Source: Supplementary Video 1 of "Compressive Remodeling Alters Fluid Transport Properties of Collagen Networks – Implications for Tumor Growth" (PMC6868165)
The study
The authors embed spheroids of human breast epithelial cells in collagen I gels, and also test cell-free collagen gels mechanically and with computer models, to study how a tumour and the fibrous matrix around it interact physically.

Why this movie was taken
It is a representative time-lapse from the basic description of spheroids in collagen. One spheroid of MCF-10A cells (human mammary epithelial line, used here to model an early tumour), seeded from about 1,000 cells and formed for 48 h in low-attachment wells with 2.5% Matrigel, sits in a 4 mg/mL collagen I gel. No drug or cross-linker is described for the spheroid gels. Imaging is label-free differential interference contrast (DIC), grey scale, 10x objective; there is no fluorescent marker. Single panel. The movies were made as minimum intensity projections of tiled 200 µm z-stacks, taken every 10 min for 48 h. The printed clock runs from 00:10 to 48:00 hours. Scale bar 200 µm.

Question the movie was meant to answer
What happens to the spheroid's size and outline, and to the collagen around it, over two days?

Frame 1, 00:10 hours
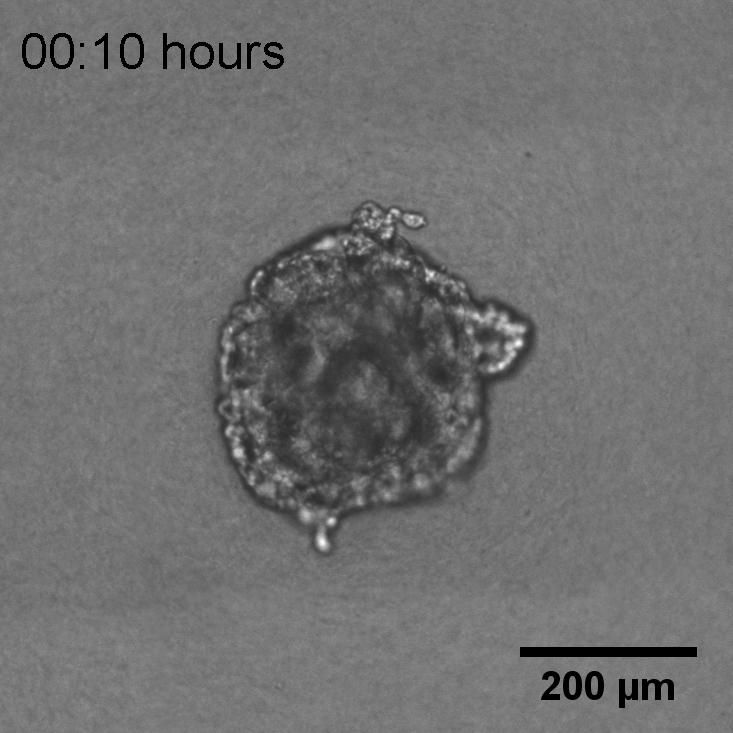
The system is a ball of MCF-10A mammary epithelial cells locked into a fibrous collagen I gel, and the two can push and pull on each other. In such epithelia, E-cadherin junctions linked to actomyosin hold the cells together, while integrins let the outer cells grip collagen. Proliferation and swelling push outward; contractility pulls fibres inward, and collagen stiffens and aligns under tension. Cells can also loosen the matrix with proteases. The movie tests which of these wins over two days: whether the spheroid grows, compacts or sends cells out, and whether the collagen is rearranged.

Just after embedding, the cells form a cohesive but imperfectly rounded aggregate, about 300 µm across. Its centre is dark because many cell layers scatter light, and the minimum-intensity projection deepens this, so darkness alone does not show a dead core. Individual rounded cells are resolvable at the rim. A lobe on one flank, a loose cluster with an elongated body at one pole and a short stub at the opposite pole are probably poorly incorporated cells left from aggregation, though early protrusions cannot be excluded from one frame. The surrounding collagen looks nearly uniform, with no clear radial fibre tracks, so any traction has not yet visibly reorganised it.

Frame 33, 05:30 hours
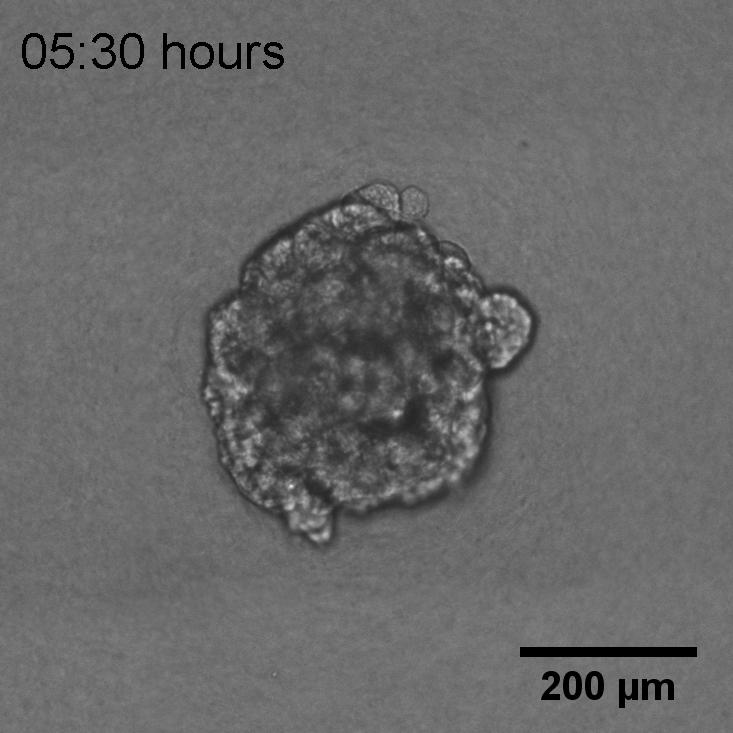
The spheroid is expanding modestly as its cells resettle after embedding, and it neither compacts nor invades. Its main body widens by roughly 5%, and its projected area, loose cells and lobes included, rises by about 7% in the first 80 minutes and about 5% over the next four hours. Both flanks gain; the larger shift on the free flank is mostly the whole sample drifting that way. This front-loaded course fits swelling or relaxation after gelation better than division alone, although proliferation may contribute.

The loosely attached cells round up. Within an hour the irregular pole cluster becomes smooth, translucent bodies, and the elongated one swells visibly, so it was not an invasive protrusion. At over 30 µm it may be a swollen or blebbing cell, or a small clump. The pointed flank lobe becomes a compact dome, as expected if cohesion and cortical tension minimise its surface, while the opposite stub broadens into a short cluster. Small rounded bulges appear later beside the lobe.

Shifting internal texture suggests cell rearrangement. The collagen still shows no clear radial tracks, so strong, sustained traction is not evident.

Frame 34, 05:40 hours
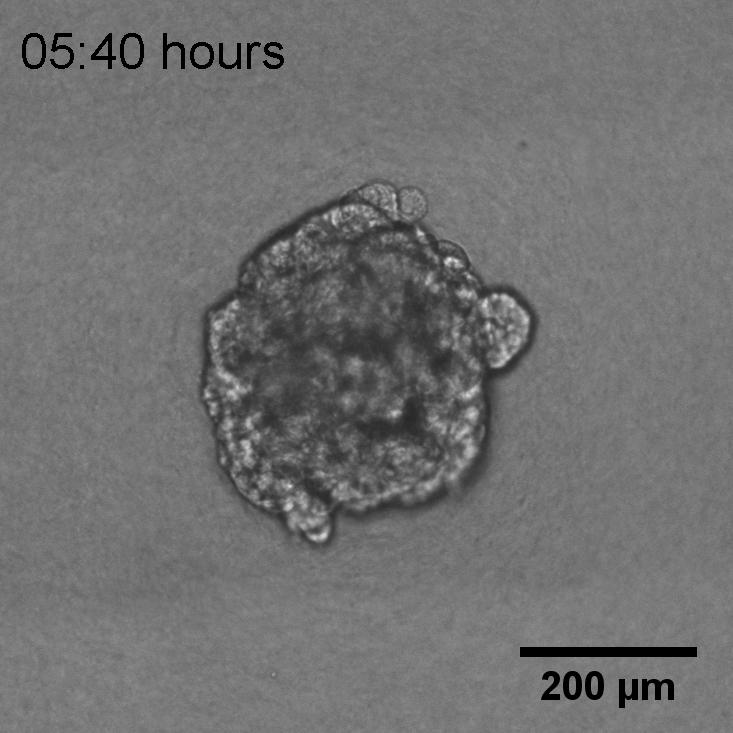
The spheroid holds its size and shape over these ten minutes, as expected if cohesion, cortical tension and the gel's resistance are near balance on this timescale. The main body, flank dome, pole bodies and opposite stub all keep their outlines to within a few micrometres, and no cell enters the collagen. A single division would add too little volume to register here, so this stillness does not argue against slow growth.

Inside, the fine grain of the cell layer changes while the larger dark patches stay put. Living cells are probably shifting organelles and jostling locally without exchanging places over long distances, although small focus differences in the projection could contribute. The collagen remains without visible radial tracks, so there is still no sign of strong pulling on the matrix.

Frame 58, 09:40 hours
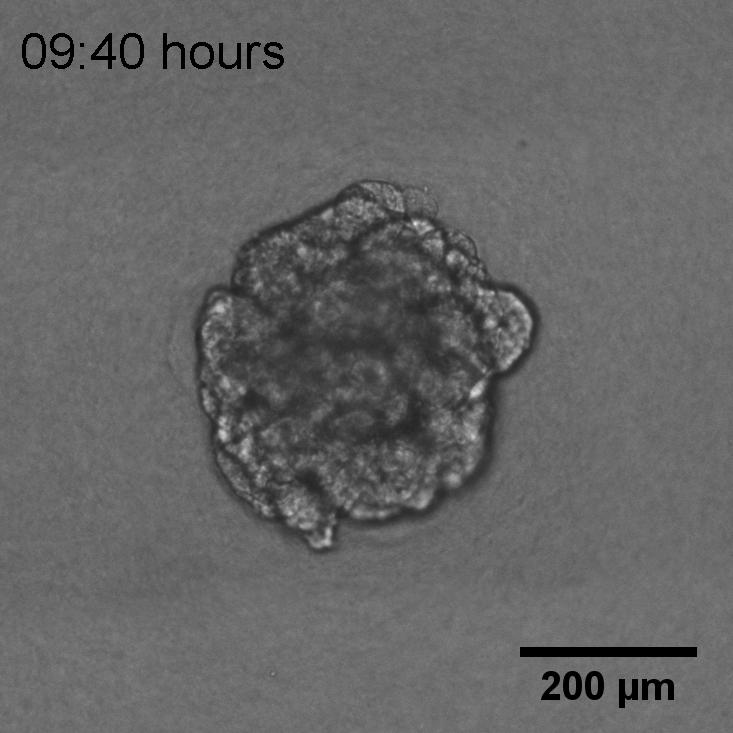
The spheroid keeps expanding slowly while its surface cells reorganise into broader, smoother-edged lobes. Its main body widens by only about 3% in four hours, while the projected area, which also counts the spreading rim bulges, rises by about 7%. Proliferation, local cell spreading or residual swelling could each account for this, and no division can be resolved.

The flank dome is becoming integrated: its base broadens and neighbouring cells fill the notch on its poleward side, as expected if new cell contacts lower the exposed surface. Small rounded bulges enlarge and multiply along the rim between dome and pole. On the opposite flank a shoulder rounds up and its groove deepens, so smoothing is local and the whole is not becoming a sphere.

At the pole, the larger body keeps a smooth contour and presses against its smaller neighbour. The smaller one loses its crisp round outline, turns granular and briefly carries a tiny speck, so it may be blebbing, spreading or deteriorating. The opposite stub changes from blunt to narrow and angular from about 07:00, perhaps an early protrusion gripping collagen, though it advances only about 10 µm.

Faint rings in the gel have run around the spheroid since the first frames without changing, so they are probably optical fringes. One arc beside the rounding shoulder is different: it becomes visible from about 07:30, and could be compressed collagen or an edge of the spheroid at another depth. Radial tracks remain absent.

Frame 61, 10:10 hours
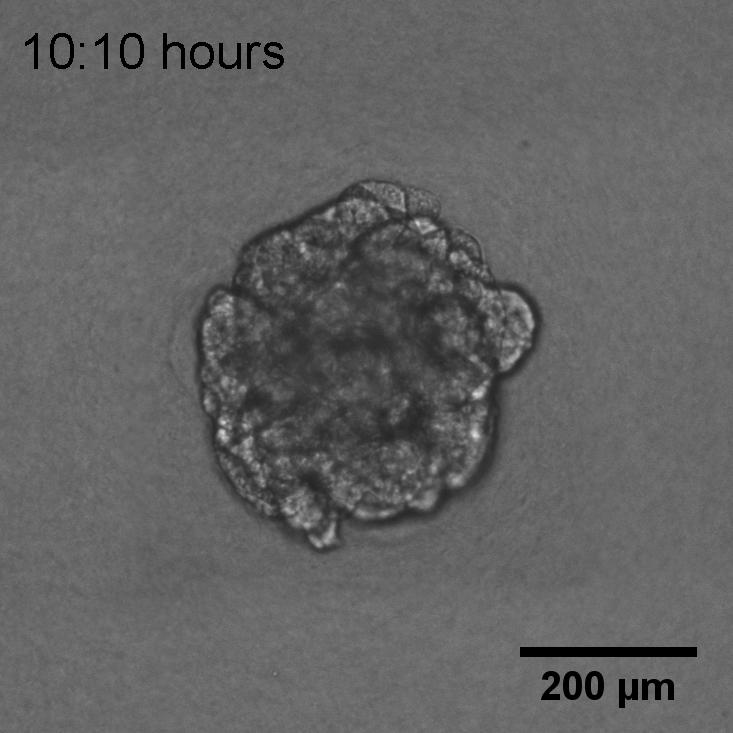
The spheroid holds its overall size for this half hour while cells at its surface keep remodelling. At the pole, the tiny speck on the smaller body disappears and that body's outline looks slightly fuller, while the larger body keeps its smooth contour and the sharp boundary between them stays. Loss of a small speck within half an hour fits a retracting bleb or a shed fragment. It does not show that the granular smaller body has recovered or died, so my earlier suggestion of deterioration stays open. The nearby rim bulge also looks smoother and more dome-like.

Deep in the spheroid, two rounded outlines fade over about 20 minutes. Cells are probably shifting in depth or changing shape there, but small focus changes could do the same.

The opposite stub becomes more wedge-shaped without advancing clearly into the gel, so it is not yet evidence of invasion. The flank dome's slight displacement matches whole-field drift, not growth. The collagen still lacks radial tracks, and its faint arcs do not change.

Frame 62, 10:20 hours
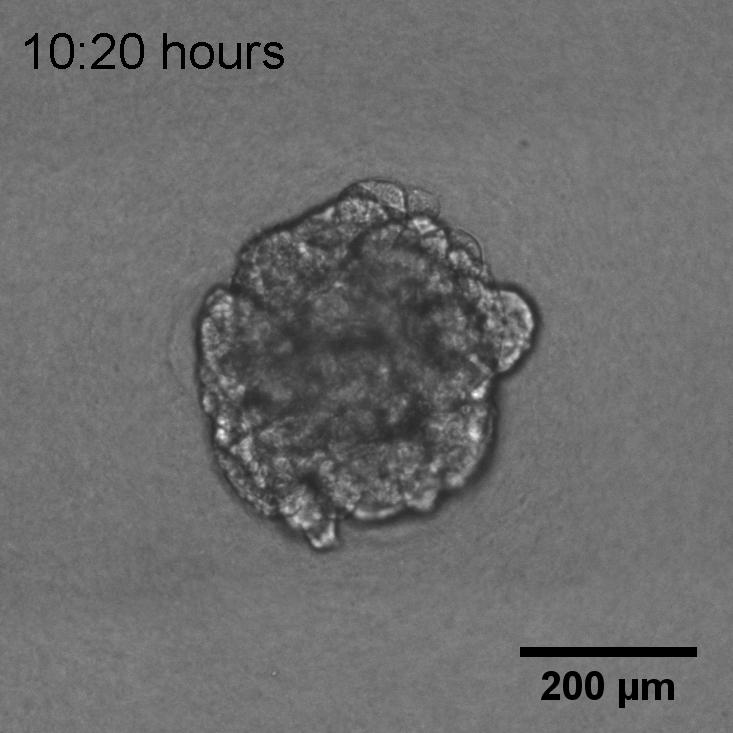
The spheroid stays in mechanical balance with its gel over these ten minutes: the main body, flank dome, pole bodies and opposite stub keep their outlines, and no cell enters the collagen. The stub neither lengthens nor retracts, so it still gives no evidence of invasion. The larger pole body keeps its smooth contour, while its smaller neighbour stays granular with a faint outline, too small a change to read as swelling or death.

Deep inside, rounded, cell-sized outlines become clearer again, one above the central dark band and one below it. Because such outlines fade and return within tens of minutes, they are weak evidence for the cell shifts in depth I suggested earlier; small focus differences in the projection are at least as likely. Cells may still be jostling locally, but no exchange of neighbours can be followed. The collagen shows no new radial tracks, so no build-up of traction is visible.

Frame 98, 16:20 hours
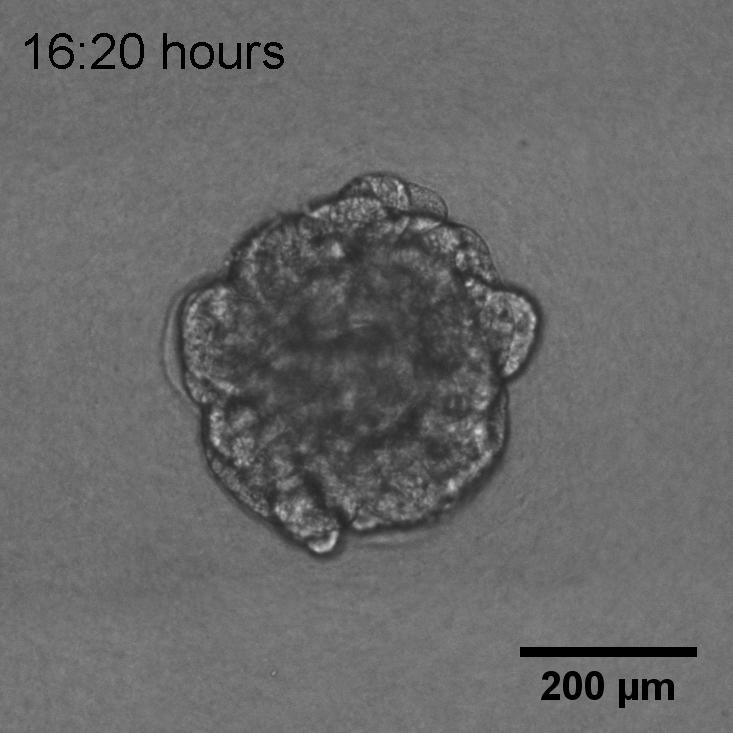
The spheroid enlarges unevenly, as cohesive groups of cells push into the gel without single cells escaping. The shoulder opposite the flank dome swells into a broad multicellular lobe, advancing about 20 µm, mostly before 13:20, then slowing. Such a fast local bulge probably reflects collective rearrangement, perhaps with proliferation; resistance from displaced collagen could explain the slowdown. Including this lobe, the body is about 10% wider, while the older flank dome barely moves.

Small rim bulges beside that dome consolidate into a broad, smooth swelling, and bumps near the opposite pole flatten, consistent with adhesion and cortical tension reducing exposed surface locally. The stub becomes blunt and rounded, weakening my suggestion of an early protrusion gripping collagen. The smaller pole body, still blurred at 13:20, has a crisp, smooth outline again by 16:20, which argues against my suggestion that it was deteriorating.

The arc beside the shoulder sharpens into a smooth contour that joins the rim at both ends and creeps outward by several micrometres as the lobe closes on it. Compressed collagen could do this, but its closed, cap-like shape also fits the lobe's own surface at another depth. Radial tracks are still absent.

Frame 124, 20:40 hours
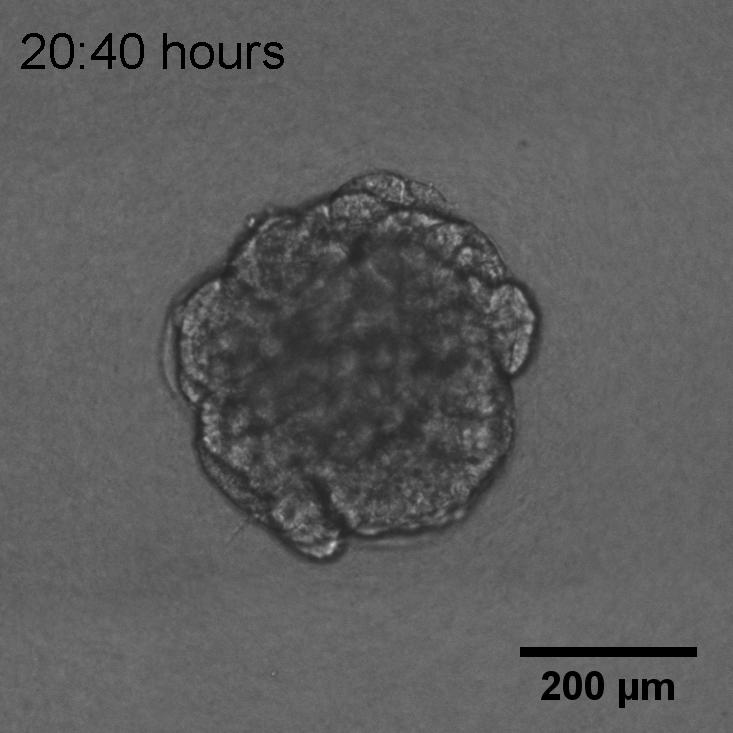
The spheroid keeps growing slowly as a cohesive tissue, now mainly by filling the clefts between its lobes. The body below the two side lobes widens by about 3–4%, whereas the flank dome and opposite lobe advance only a few micrometres. Cells beside the dome bulge outward and make its upper notch shallower; the notch above the opposite lobe also softens. Proliferation with local rearrangement could drive this, cohesion favouring filled clefts, although no division is resolved.

The larger pole body flattens and broadens against the main mass, probably through increased adhesion, while its smaller neighbour becomes thinner and more granular, by spreading or by deterioration. The stub merges further into a blunt, multicellular lobe.

Beside it, surface cells now probe the gel: from about 19:00 a hair-thin process grows out of the rim, reaching roughly 25–30 µm by 19:30. It bends, briefly branches and carries a knob within ten-minute steps through 20:40. A tensed collagen fibre should not reshape so fast, so this is probably a filopodium-like protrusion. No cell body follows it. From about 19:00 a tiny irregular bump also appears on the rim between the pole and the opposite lobe, perhaps a bleb, debris or an early protrusion. The collagen shows no organised radial tracks.

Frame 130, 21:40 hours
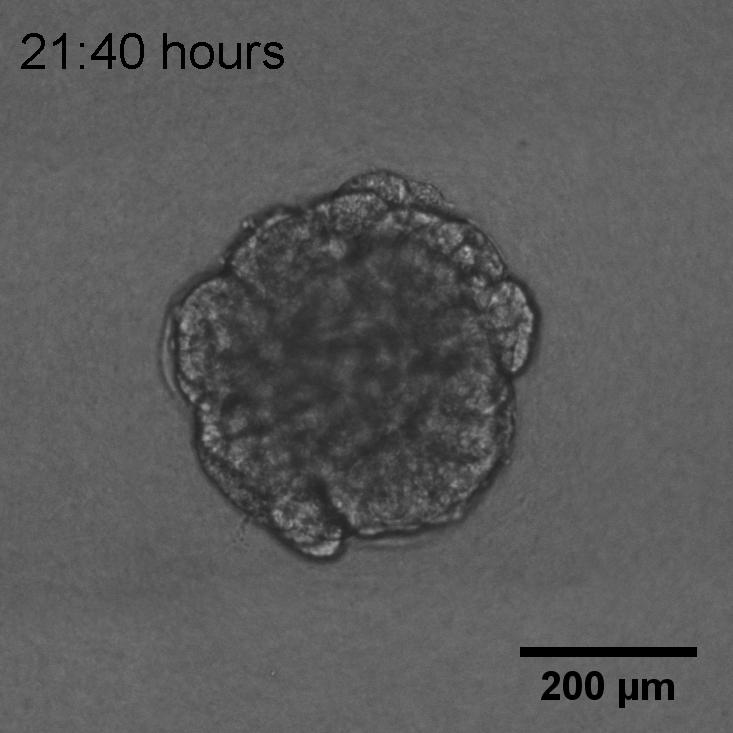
The spheroid holds its size this hour, its main outline staying within a few micrometres, while cells at its edge and interior remain active. Growth is too slow to register here, and no cell leaves as an invader.

Beside the stub, the hair-thin process branches, then thickens at its base with dark knobs by about 21:20, and by 21:40 ends in a cluster of granular specks. Branching and beading within an hour support a slender cell protrusion that is remodelling and partly breaking up, rather than a collagen fibre held by steady pulling; some specks may be shed fragments. The tiny rim bump near the pole shrinks to a small speck slightly farther out, more like a bleb or shed fragment than sustained invasion.

The cleft above the lobe opposite the flank dome looks sharper again, so the softening I noted earlier was not steady cleft filling. Inside, rounded patches give way to more streaked texture, perhaps from cells changing shape, although focus shifts could contribute. The collagen still shows no radial tracks.

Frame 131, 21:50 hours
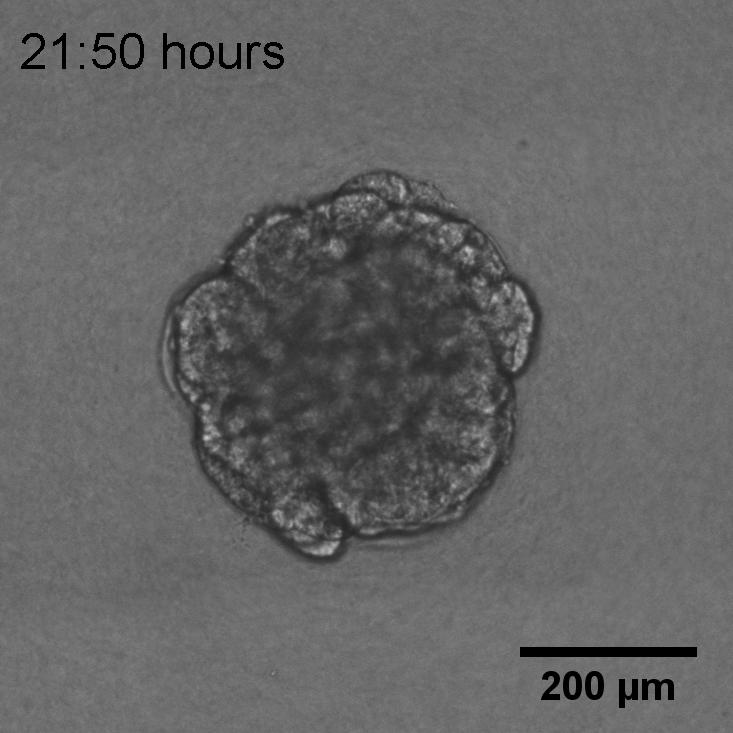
The spheroid stays in near mechanical balance with its gel over these ten minutes. Its main outline, both side lobes and the blunt lobe that grew from the stub hold to within a few micrometres, and no cell moves out into the collagen. Growth at the rate seen earlier would be too small to detect here.

Deep inside, the streaked texture partly gives way to rounded, blotchy patches, while the larger dark bands and the bright cell groups near the rim stay in place. Such a quick reversal weakens my suggestion that the streaks showed cells changing shape; small focus differences are at least as likely, perhaps with some local jostling.

The granular specks beside the stub remain without re-forming a line, so they still give no sign of a tensed fibre or a renewed protrusion. The tiny speck near the pole stays at the rim and does not advance. The collagen shows no new radial tracks.

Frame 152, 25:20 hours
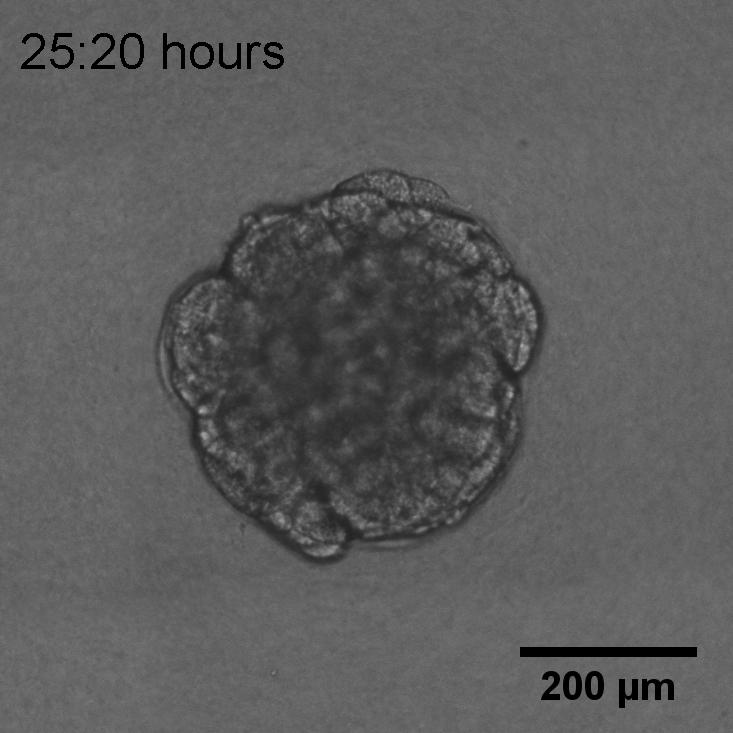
The spheroid keeps expanding slowly as a cohesive tissue, and its outer lobes now advance slightly more than the body below them. The span across the two side lobes widens by roughly 1.5%, mostly through the lobe opposite the flank dome, which moves out by under 10 µm. Proliferation with local rearrangement probably drives this, but no division is resolved. The clefts above that lobe and below the flank dome remain sharp, so growth is not simply rounding the spheroid.

At the pole, the smaller body regains a smooth contour and a distinct boundary with its larger neighbour, which weakens my earlier suggestion that it was deteriorating. The lobe from the stub blends into the body on one side while keeping a deep cleft on the other, as expected if adhesion joins neighbouring cells only locally. The tiny bump near the pole becomes a small rounded knob without advancing, more like a bleb or small cell than an invader.

Beside the stub, short thin lines reappear at the same rim site between about 22:40 and 23:40, while the specks farther out thin to a small cluster. Cells there probably keep probing the gel and withdrawing, since nothing follows these lines outward. The collagen still shows no radial tracks.

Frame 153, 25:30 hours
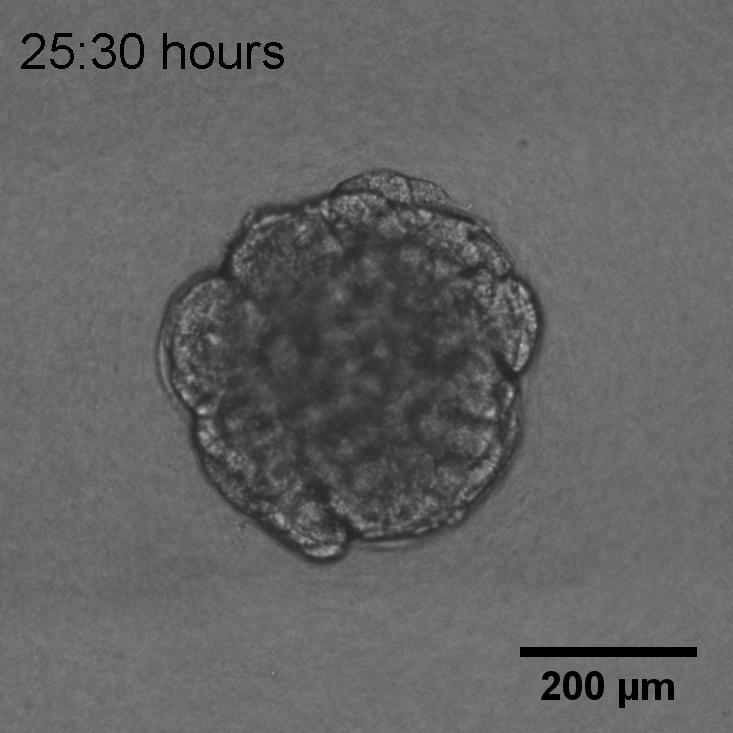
The spheroid stays in near mechanical balance with its gel over these ten minutes: the main body, both side lobes and the lobe from the stub keep their outlines, and the clefts between them stay open. Cohesion and gel resistance evidently hold this lobed shape steady, while growth at the recent rate of a few percent over several hours would be too small to see.

At the rim near the pole, the small knob loses its rounded outline and looks more angular, without reaching farther into the collagen. A bleb can change shape this fast, so this fits a bleb somewhat better than a stable small cell, although a slight focus difference could also blur it. The two pole bodies keep their shared boundary.

Inside, fine grain shifts while the larger dark bands and pale, cell-sized patches stay in place, consistent with organelle movement and local jostling rather than neighbour exchange. The collagen shows no radial tracks, so there is still no visible sign of organised pulling.

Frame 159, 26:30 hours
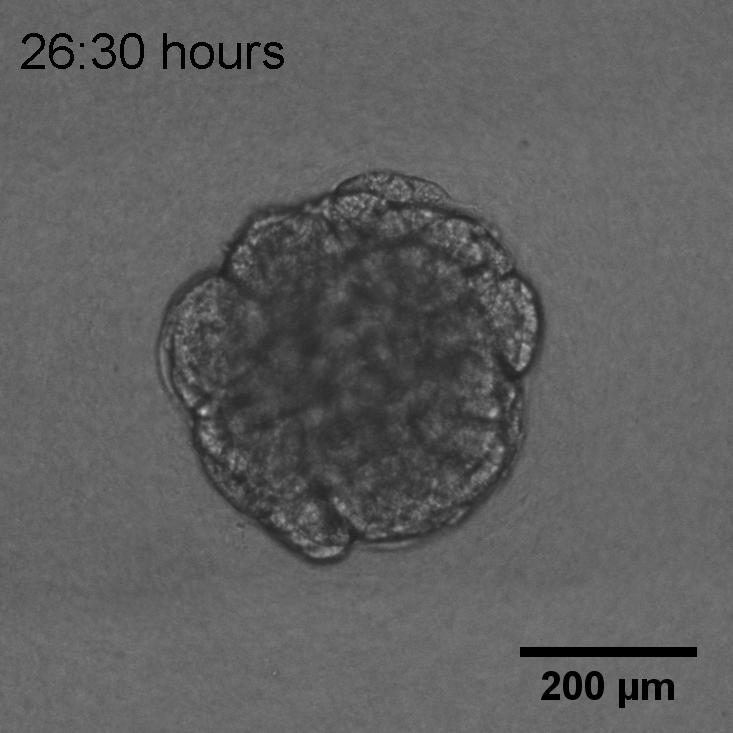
The spheroid keeps its size this hour while its surface and interior keep remodelling. Apart from slight whole-field drift, the main outline, side lobes and stub-derived lobe hold to within a few micrometres, and their clefts stay open, so cohesion and gel resistance still look nearly balanced.

Near the pole, the small angular knob sinks into a smoother rim. Its loss without any advance into the collagen fits a retracting bleb, or a small cell being drawn into the surface, and argues against invasion. The two pole bodies now share a lower, more continuous profile with a fainter boundary, perhaps because they adhere more tightly to each other and the main mass.

Inside, a pale, cell-sized patch toward the lobe opposite the flank dome fades gradually, while rounded groups beneath the pole become better outlined. Local cell rearrangement could do this, but a gradual focus shift is also possible. The collagen still shows no radial tracks.

